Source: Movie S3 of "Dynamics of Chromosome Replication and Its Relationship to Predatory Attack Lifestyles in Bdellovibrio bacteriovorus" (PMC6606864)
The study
The authors follow chromosome replication in single living cells of the predatory bacterium B. bacteriovorus, which invades other Gram-negative bacteria and reproduces inside them, using time-lapse fluorescence microscopy with E. coli as prey.

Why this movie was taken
It shows a predator with an abnormally elongated E. coli prey cell, a form seen occasionally in the cultures. The predator is strain HD100 DnaN-mNeonGreen/PilZ-mCherry; the prey (E. coli S17-1) is unlabelled and seen only in bright field (grey). Red is PilZ-mCherry, which labels the cytoplasm of attack-phase predators. Green is DnaN-mNeonGreen, the replication sliding clamp: discrete foci are read as assembled replisomes, diffuse signal as no assembled replisome. Cells lie under an agarose pad where predators can move and prey are immobilised. Single merged panel, one frame every 5 min; the printed clock runs from -105 to 375 min (what sets zero is not stated for this movie). Scale bar 1 µm.

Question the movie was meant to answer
What happens to the predator, its replisomes and the prey over time when the prey cell is unusually long?

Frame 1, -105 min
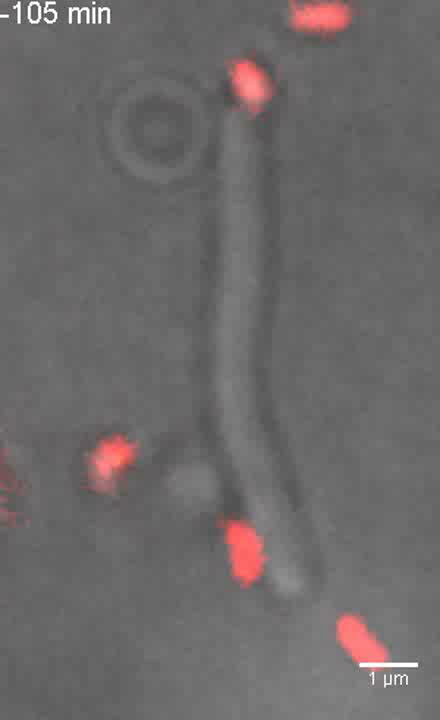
Bdellovibrio bacteriovorus is a small predator that alternates between two states. Attack-phase cells hunt without replicating their DNA. After attaching to a Gram-negative prey, a predator normally enters the periplasm, rounds the prey into a bdelloplast, digests the cytoplasm, grows as a filament while copying its chromosome several times, then divides into progeny that lyse the host. Progeny number is known to scale with prey size, so an overlong E. coli tests how far growth and replication extend when food is plentiful, and whether such a cell can be remodelled like a normal one. DnaN-mNeonGreen should report when replisomes assemble, and PilZ-mCherry marks the attack-phase cytoplasm.

At this point the predators are still in attack phase and outside the prey. Each roughly 1 µm cell is filled with PilZ-mCherry, and none shows a distinct DnaN focus, consistent with no assembled replisome. The prey is a smooth, gently bent rod over 8 µm long, with no visible septum, rounding or internal predator, so it appears intact. One predator touches its upper pole and another lies against its flank near the opposite end; either could be attaching, but a single frame cannot separate attachment from chance contact. The others appear free of this prey.

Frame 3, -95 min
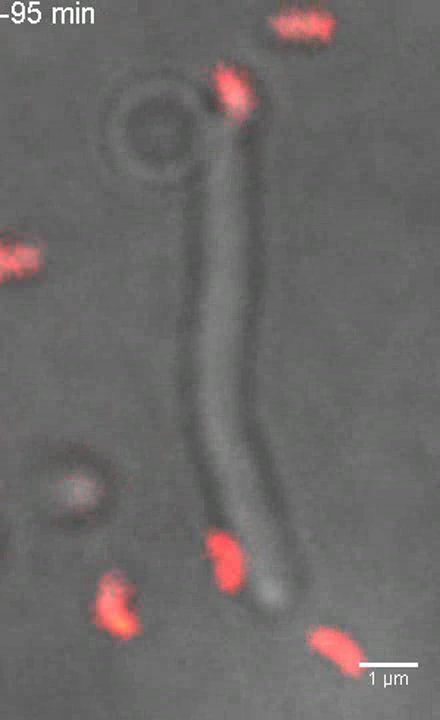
The upper predator is now more likely to be attached to the prey, although none has entered. Through all three time points it keeps one end against the prey's pole, which fits attachment through the non-flagellated invasive pole, known from other work. The flank predator also holds its place but lies lengthwise alongside, a less telling posture. Persistence alone is weak evidence, because two predators not touching this prey also barely move relative to it. Others still come and go between frames, so at least some attack-phase cells remain mobile under the agarose.

Both contacting predators keep their shape and PilZ-mCherry signal outside the prey outline, without a distinct DnaN focus. A newly arrived free predator has a slightly yellowish patch near one end, possibly some DnaN-mNeonGreen overlapping PilZ-mCherry, but too blurred to call a replisome. The prey remains a smooth rod with no rounding, so there is no visible sign of bdelloplast formation; any opening of its envelope at the contact site would be unresolved here.

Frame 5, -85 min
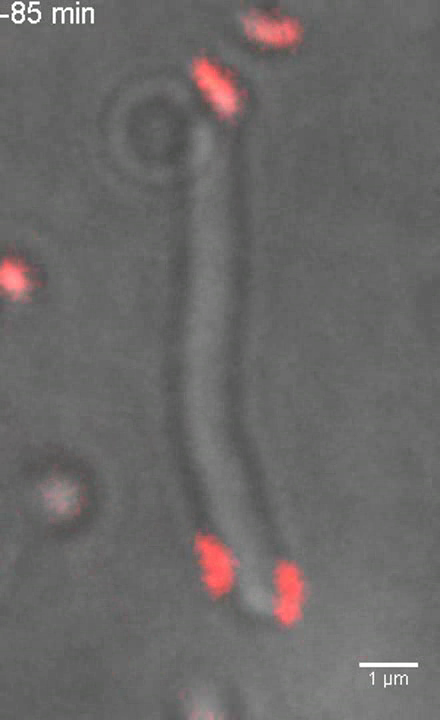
A third attack-phase predator has reached the prey, so this long E. coli now has candidates for attachment at both poles and on its flank. The new contact is probably made by the predator that sat just beyond the far pole: a cell there first meets the pole end-on, then lies lengthwise beside it. That change of posture suggests a loose or exploratory contact rather than firm anchoring by the invasive pole, although five-minute sampling cannot prove it is the same cell throughout.

The predator at the opposite pole still keeps one end against the prey while its body tilts, which strengthens the case for attachment by that end. The flank predator holds its place. The cell with the yellowish patch is no longer where it was, so that patch cannot be followed.

None of the contacting predators has entered or shows a distinct DnaN focus, and the prey remains an unrounded rod. The predators still appear to be in the pre-replicative attack phase.

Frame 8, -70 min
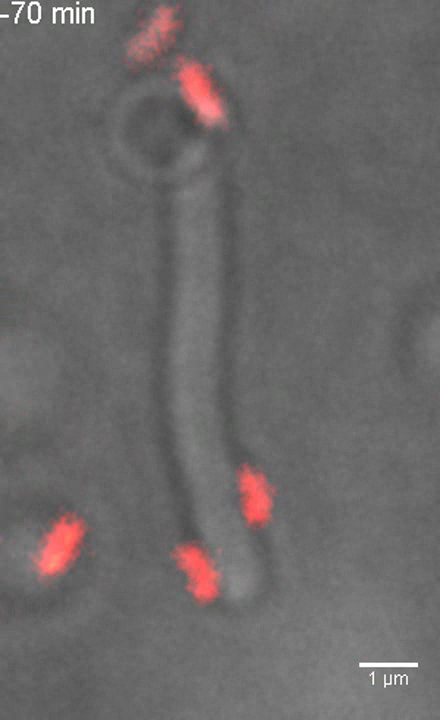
The third predator's contact was indeed exploratory: the E. coli pole it had reached is now free, and a predator sits about 1.5 µm further along the same flank. This is most likely the same cell, relocated within one five-minute step and then staying put for the next ten minutes. Such a move followed by a pause fits a predator sampling the prey surface before committing, perhaps by gliding or pilus-based contact, though neither can be seen here.

The other two contacting predators look more firmly associated. As the prey shifts sideways by roughly 0.3 µm, the upper-pole predator and the opposite flank predator shift with it, although passive pushing is possible and a small gap may be opening at the upper pole.

The prey has begun to change. Its body shortens from about 8.5 to 7.9 µm as the upper end draws back, and it thickens slightly. This could be the first softening of its wall, although a slight tilt would also shorten it. All three predators keep their shape and PilZ-mCherry signal outside the prey, without a DnaN focus. A newcomer away from this prey has a faint orange tint, too diffuse to call a replisome.

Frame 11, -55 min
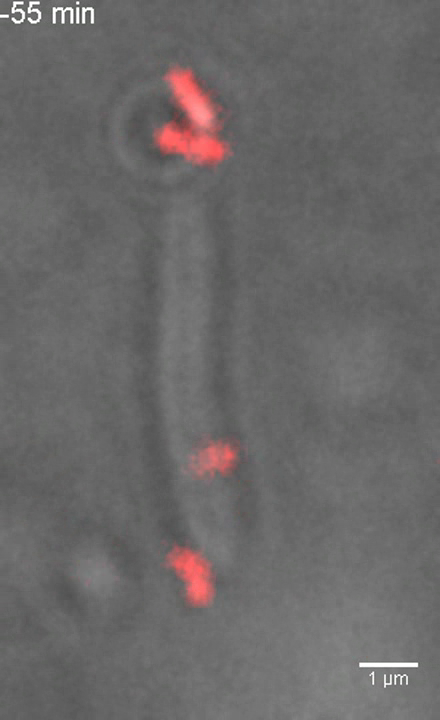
The E. coli is shrinking in length, and the flank predator changes posture in a way that fits the start of entry but does not yet show it. The prey body falls from about 7.9 to 6.5 µm, with the largest step in the last five minutes, and becomes somewhat wider. In the same step the lengthwise flank cell is replaced by a dimmer, crosswise predator overlapping the prey about half a micrometre along from the pole, probably the same cell. It may have swung onto one pole to attach, begun to enter, or moved above or below the prey. The predator on the opposite flank does not dim, so a general loss of focus does not explain the change.

The upper-pole predator stays in place while the prey's pole withdraws by nearly 1 µm, which weakens the case that it is firmly attached. A second predator now lies crosswise beside it, next to a round, ring-like body of unclear identity and also short of the prey's visible end. The opposite flank predator holds its place.

The free predator's orange tint briefly gathered into a compact polar spot, a possible DnaN focus, before the cell faded, probably by leaving the focal plane. Predators at the prey show no DnaN focus.

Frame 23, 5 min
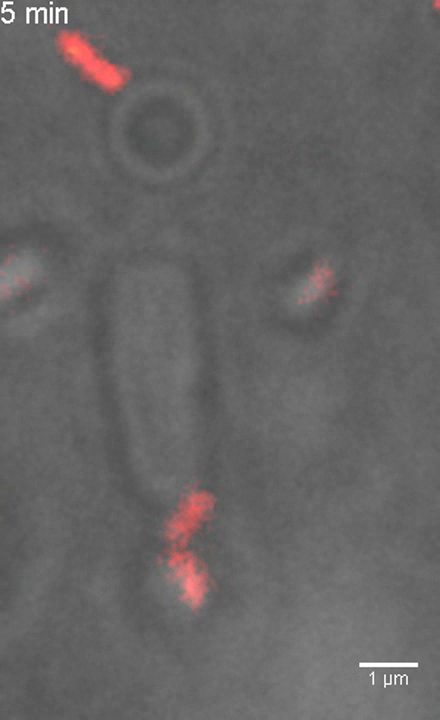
One predator has probably entered the E. coli, and the prey is being remodelled around it. The crosswise flank cell becomes a compact spot set into the prey's edge from -45 to -30 min. By -25 min it is a lengthwise rod at the prey's side; it slides about half a micrometre by -10 min, turns across the lower pole by -5 min and stays there. This fits end-first insertion through the flank and then movement in the periplasm. After entry into a normal prey in a companion movie, the predator likewise lies as a rod beside the shrunken prey body. The passage is not resolved; in other work it takes about 4 min in E. coli (PMC3276566).

Meanwhile the visible prey body shortens from about 6.5 to 4 µm and widens by about a third, mostly by -40 min, and then nearly stabilises as a stout, unrounded cylinder. This argues against simple cytoplasmic shrinkage and fits bdelloplast formation, in which predator endopeptidases cut peptidoglycan cross-links and round the prey (PMC3276566). The prey envelope probably extends beyond the bright body, since a faint cap remains past its upper end and the invader lies past its lower end.

The other predators stay put as the prey ends retract, and the upper two leave by -20 min, so they were probably not firmly attached. No DnaN focus appears, so remodelling precedes any detectable replication.

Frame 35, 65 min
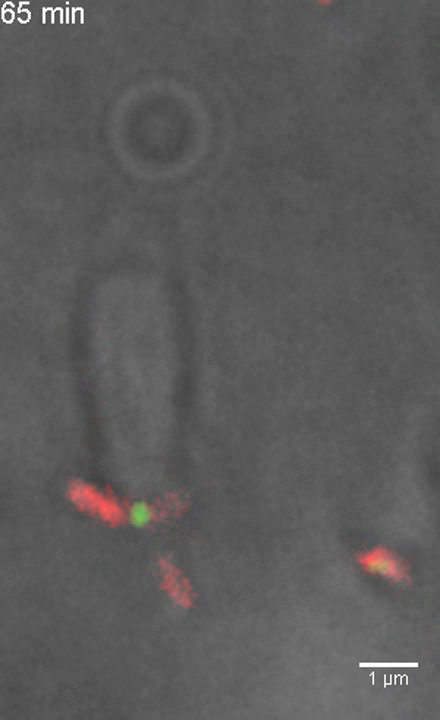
The invader has assembled a replisome, the first clear sign that it has left the non-replicative attack phase. A weak DnaN focus appears at one end of the predator lying across the prey's lower pole by 15 min, about an hour after the prey compacted. It strengthens a little at 30 min, is weakest near 45 min, then becomes compact and bright by 60–65 min. In other prey species the first focus appears about 45 min after bdelloplast formation and at the invasive pole (PMC10294633), so a single focus at one end fits the start of replication there. The brightening may reflect more clamps loaded, more DnaN made, or better focus.

The same predator loses more than half of its PilZ-mCherry signal. This would suit shutdown of the attack-phase program, but a predator that stays just outside the prey fades too, if less, while newcomers are bright, so bleaching probably contributes much of it.

The invader stays put while its neighbours shift and some leave. A predator arrives on the prey flank at 55–60 min, and at 65 min a bright one, perhaps the same cell, touches the focus without seeming to own it. The prey holds its stout shape, so replication begins after remodelling has largely finished.

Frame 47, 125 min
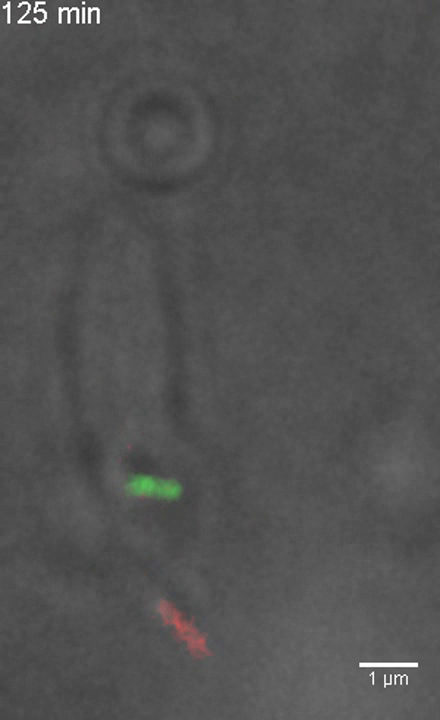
The invader is now growing at the prey's lower end, and its DnaN signal goes from one compact focus to an extended, lobed band, probably because replisomes are separating or more are assembling on the copied chromosome. The focus first resolves into two, about 0.4 µm apart, at 80 min, then appears as one bright oval from 85 to 105 min. From 75 to 95 min the faint PilZ-mCherry forms two arms with DnaN between them, so the focus has moved inward or the cell has grown past its original pole. DnaN shows two lobes at 110 min, dims along the curved body at 115 min, is brightest at the two ends of a bar at 120 min and forms a roughly 0.9 µm band at 125 min. In other prey, a pair of foci can be the two forks of one round splitting and rejoining (PMC10294633), so the pair need not mean a second round; defocus and unloaded clamp could also smear the signal.

PilZ-mCherry is almost gone from this cell. From 85 min the prey end bulges around it, strengthening the case for periplasmic residence. The prey also appears to lengthen by about 1 µm at its other end at 120–125 min, when the neighbouring ring-like body also changes, so focus may contribute.

Another attack-phase predator sits on the prey flank from 70 to 95 min, then leaves without visible entry.

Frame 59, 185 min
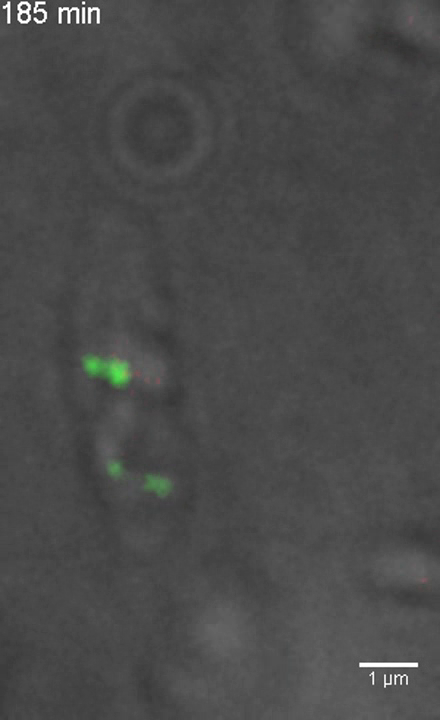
The invader is now a long, winding filament inside the prey, and its replisomes have increased from one or two clusters to about four. The 125 min DnaN band resolves into two foci by 130–140 min, supporting closely spaced replisomes over smeared signal. A single bright focus follows at 145 min, and at 150 min a second bright focus lies about 1.6 µm further up the prey. A pale, curved body joins it to the first, which argues for one filament, though a second invader is not excluded. One of the pair may have travelled along the filament, as in other prey, where one replisome follows a new origin toward the opposite pole (PMC10294633), or a new one may have assembled. The lower focus splits by 175 min and the upper one by 185 min, so different parts of the filament change out of step; separating forks and overlapping rounds cannot be told apart here.

Between 135 and 185 min the filament's curves become visible across the prey's lower half, consistent with growth fed by prey contents. The prey's other half still shows no DnaN. Its outline keeps its longer shape after the ring-like neighbour regains its earlier look, so focus alone does not explain that lengthening; the prey contents may have spread into an envelope they had drawn back from. The outline later fades, through digestion or defocus.

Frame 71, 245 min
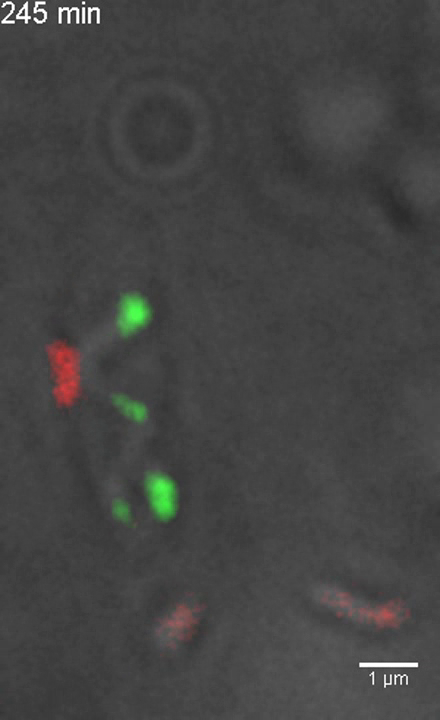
The invader keeps growing as one undivided filament, now reaching into the half of the prey that earlier showed no DnaN. Its zigzag body is traceable from end to end at 225–235 min, roughly 5–6 µm along its curves, which makes a second invader less likely. The lower end stays near its prey pole while the upper end advances, so the growing body probably extends into the free space and winds as the prey wall confines it.

Replisomes spread with it. The upper pair separates by 215 min, when a faint third focus appears at the advancing tip; this is bright by 220 min, dims at 235 min, then brightens again, perhaps through focus. The lower signal is an elongated pair at 195–200 min, compact from about 215 to 230 min, then lengthens and resolves into separate clusters by 245 min. The total remains about four clusters, so some replisomes may finish or merge as others start. A focus at the second tip is not unexpected: in prey large enough for five or more progeny, late rounds can also start at the non-invasive pole (PMC10294633), though migration from the upper pair is equally possible. No constrictions are visible.

An attack-phase predator, bright with PilZ-mCherry, is on the prey flank by 215 min, shifts about 1 µm along it and rests from 225 min without visible entry.

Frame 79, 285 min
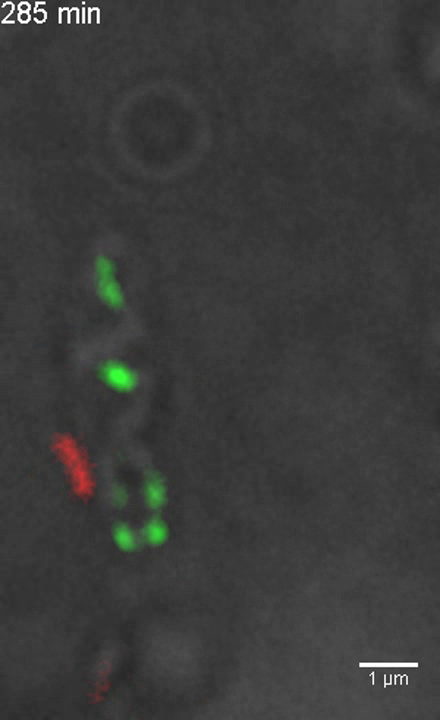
The invader is still in its growth and replication phase. As one winding filament it now spans about 5.3 µm of the prey, up from about 4 µm, and carries roughly six or seven DnaN clusters instead of four. Most new clusters arise in its lower part: both clusters there lengthen by 250 min, and by 260 min a U-shaped row of about four lines the prey pole, resolving most clearly at 285 min. The filament probably folds back on itself there as the wall blocks its path. Chromosome copies in this region appear to be starting further rounds, although separating sister replisomes could also add foci.

The upper end advances beyond its focus, which becomes two-lobed by 280 min. The middle cluster stretches between 265 and 280 min, then is compact again, so no lasting split is shown. Stretches without foci remain between clusters, and no constrictions are visible.

An attack-phase predator shifts up and down the prey flank over roughly 2 µm without entering.

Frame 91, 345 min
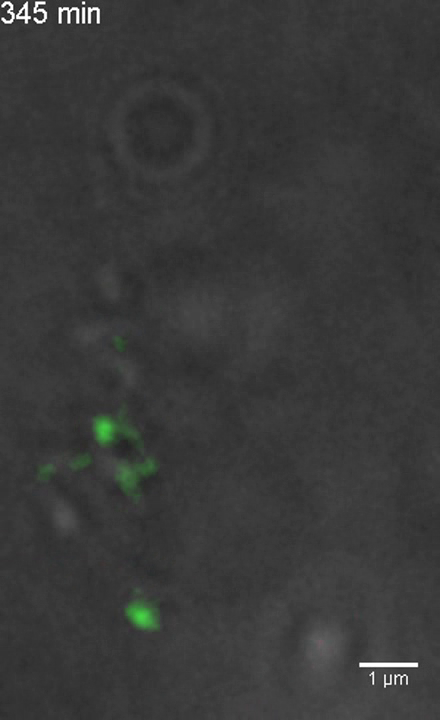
The invader has stopped growing, divided along its length and begun releasing progeny, so the long prey is used up. Through 305 min the filament still carries strong replisomes, but by 315 min only the lower pole keeps a bright DnaN cluster, while the upper clusters fade and the body looks beaded. At 320 min the upper signal is spread diffusely along the body, as expected when clamps leave the DNA. This fits replication ending unevenly along the filament as septation starts.

By 325 min separate short rods are visible, one already just beyond the old lower pole, so the prey envelope has probably opened. In the same step the lower-pole cluster disappears and bright spots appear near the upper end and the middle, so the daughters have shifted or turned. At 335–345 min rods lie crosswise and scattered, some past the prey's former flank and pole. Known lytic enzymes and the onset of motility would explain this, though neither is seen directly.

Several daughters carry diffuse DnaN, as expected after replisomes disassemble. Compact bright spots are either unfinished replisomes or rods seen end-on. PilZ-mCherry is not yet evident in the progeny; a patch at 335 min is probably the visiting predator that lay beside the site at 330 min. Overlap and departures prevent a reliable progeny count.

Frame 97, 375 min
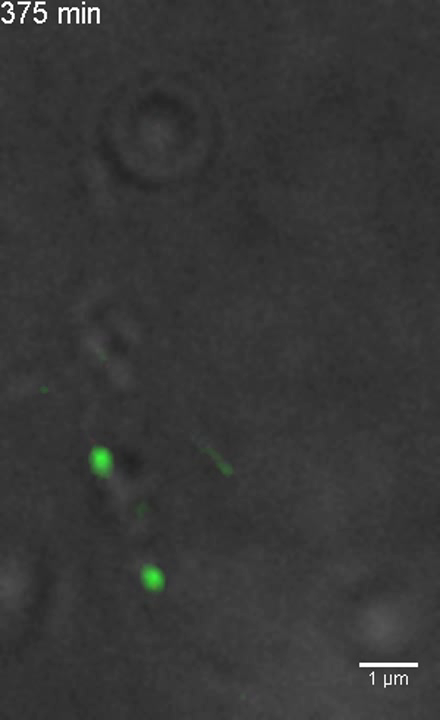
The progeny are dispersing and most no longer show DnaN foci, as expected once replisomes disassemble and daughters return to the non-replicative state. The mesh of DnaN-bearing rods at the old prey site breaks up by 355 min. Bright field then shows short rods, many with little or no DnaN, strung along the emptied site, and by 375 min few are visible, although a focus change in the last frame may hide some. A thin rod with diffuse DnaN now lies about 1.5 µm away, probably a daughter that has become mobile.

Two bright, compact DnaN spots persist but change position, one by roughly 1.5 µm in the last step if it is the same cell. The lower spot becomes ragged and elongated at 365 min, then compact again. Tilting rods viewed end-on could explain this better than stable replisomes, although incomplete replication remains possible.

PilZ-mCherry is still not evident, so recovery of the attack-phase reporter is not shown; slow maturation or bleaching could hide it. No prey outline survives, and a final progeny count is not possible.

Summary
*Bdellovibrio* hunts without replicating, then uses one prey cell to grow, copy its chromosome repeatedly and divide. From -105 min, attack-phase predators bright with PilZ-mCherry touched an *E. coli* about 8.5 µm long, some moving on. The prey began to shorten by -70 min (7.9 µm) and compacted into a stout cylinder about 4 µm long, mostly between -60 and -40 min. Wall-cutting predator enzymes, known from other work (PMC3276566), probably drove this. Over the same time one flank predator turned crosswise, sank into the prey's edge and then moved to its lower pole, so it was probably the invader, although the passage itself falls between frames.

This cell showed a weak DnaN focus by 15 min and a bright one by 60–65 min, while its PilZ-mCherry faded, partly through bleaching. It then grew as a winding filament. Clusters rose from one or two to about four by 185 min and six or seven by 285 min. By 315 min most upper foci had faded and the body looked beaded. Separate rods appeared at 325 min, scattered by 345 min, and were dispersing at 375 min, when no prey outline remained.

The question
The movie answers the question partly. An overlong prey is remodelled into a stout, unrounded cell (-70 versus 65 min) and supports a complete predator cycle. The predator starts replication at one focus (15–65 min), accumulates clusters along one long filament (245 and 285 min), then divides and releases progeny (325–375 min), consuming the prey. From prey compaction near -45 min to release is about 370 min, close to the cycle reported in a large prey species (379 min, PMC10294633). Replisome dynamics and filament growth are clear. The exact moment of entry, any second invader and the progeny count are not, because cells overlap, leave focus or depart. Progeny number scales with *E. coli* size in other work (PMC10294633), but with one prey and no matched normal-length prey in view, this movie cannot show that extra length yields more replication or progeny, or changes timing.

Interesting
First, the prey may change shape without losing envelope. The visible body more than halves in length as its width grows about 1.75-fold, which alone would mean losing roughly a quarter of its surface. A faint cap and the invader beyond its ends suggest a longer envelope, nearer 5.7 µm, which would keep surface about constant, and the contents appear to refill it after 120 min. Perhaps remaining cross-links stop it short of a sphere. Confidence is low, since edges are blurred. Membrane and peptidoglycan labels, with endopeptidase mutants, would test it.

Second, replication is uneven along the filament: most late clusters arise near the lower pole, and the strongest cluster persists there until 320 min. Local chromosome copies may start rounds independently. Confidence is moderate, since clusters can merge, defocus, or be splitting forks of one round. Three-dimensional imaging of DnaN with labelled origins and termini would test it.

Third, attack-phase predators visit the occupied prey (60–95 min and from 215 min) without visible entry. Softening of the prey wall by the first invader is thought to hinder a second (PMC3276566), or these may be chance contacts. Confidence is low. Entry rates of differently labelled predators into intact and occupied prey could be compared.

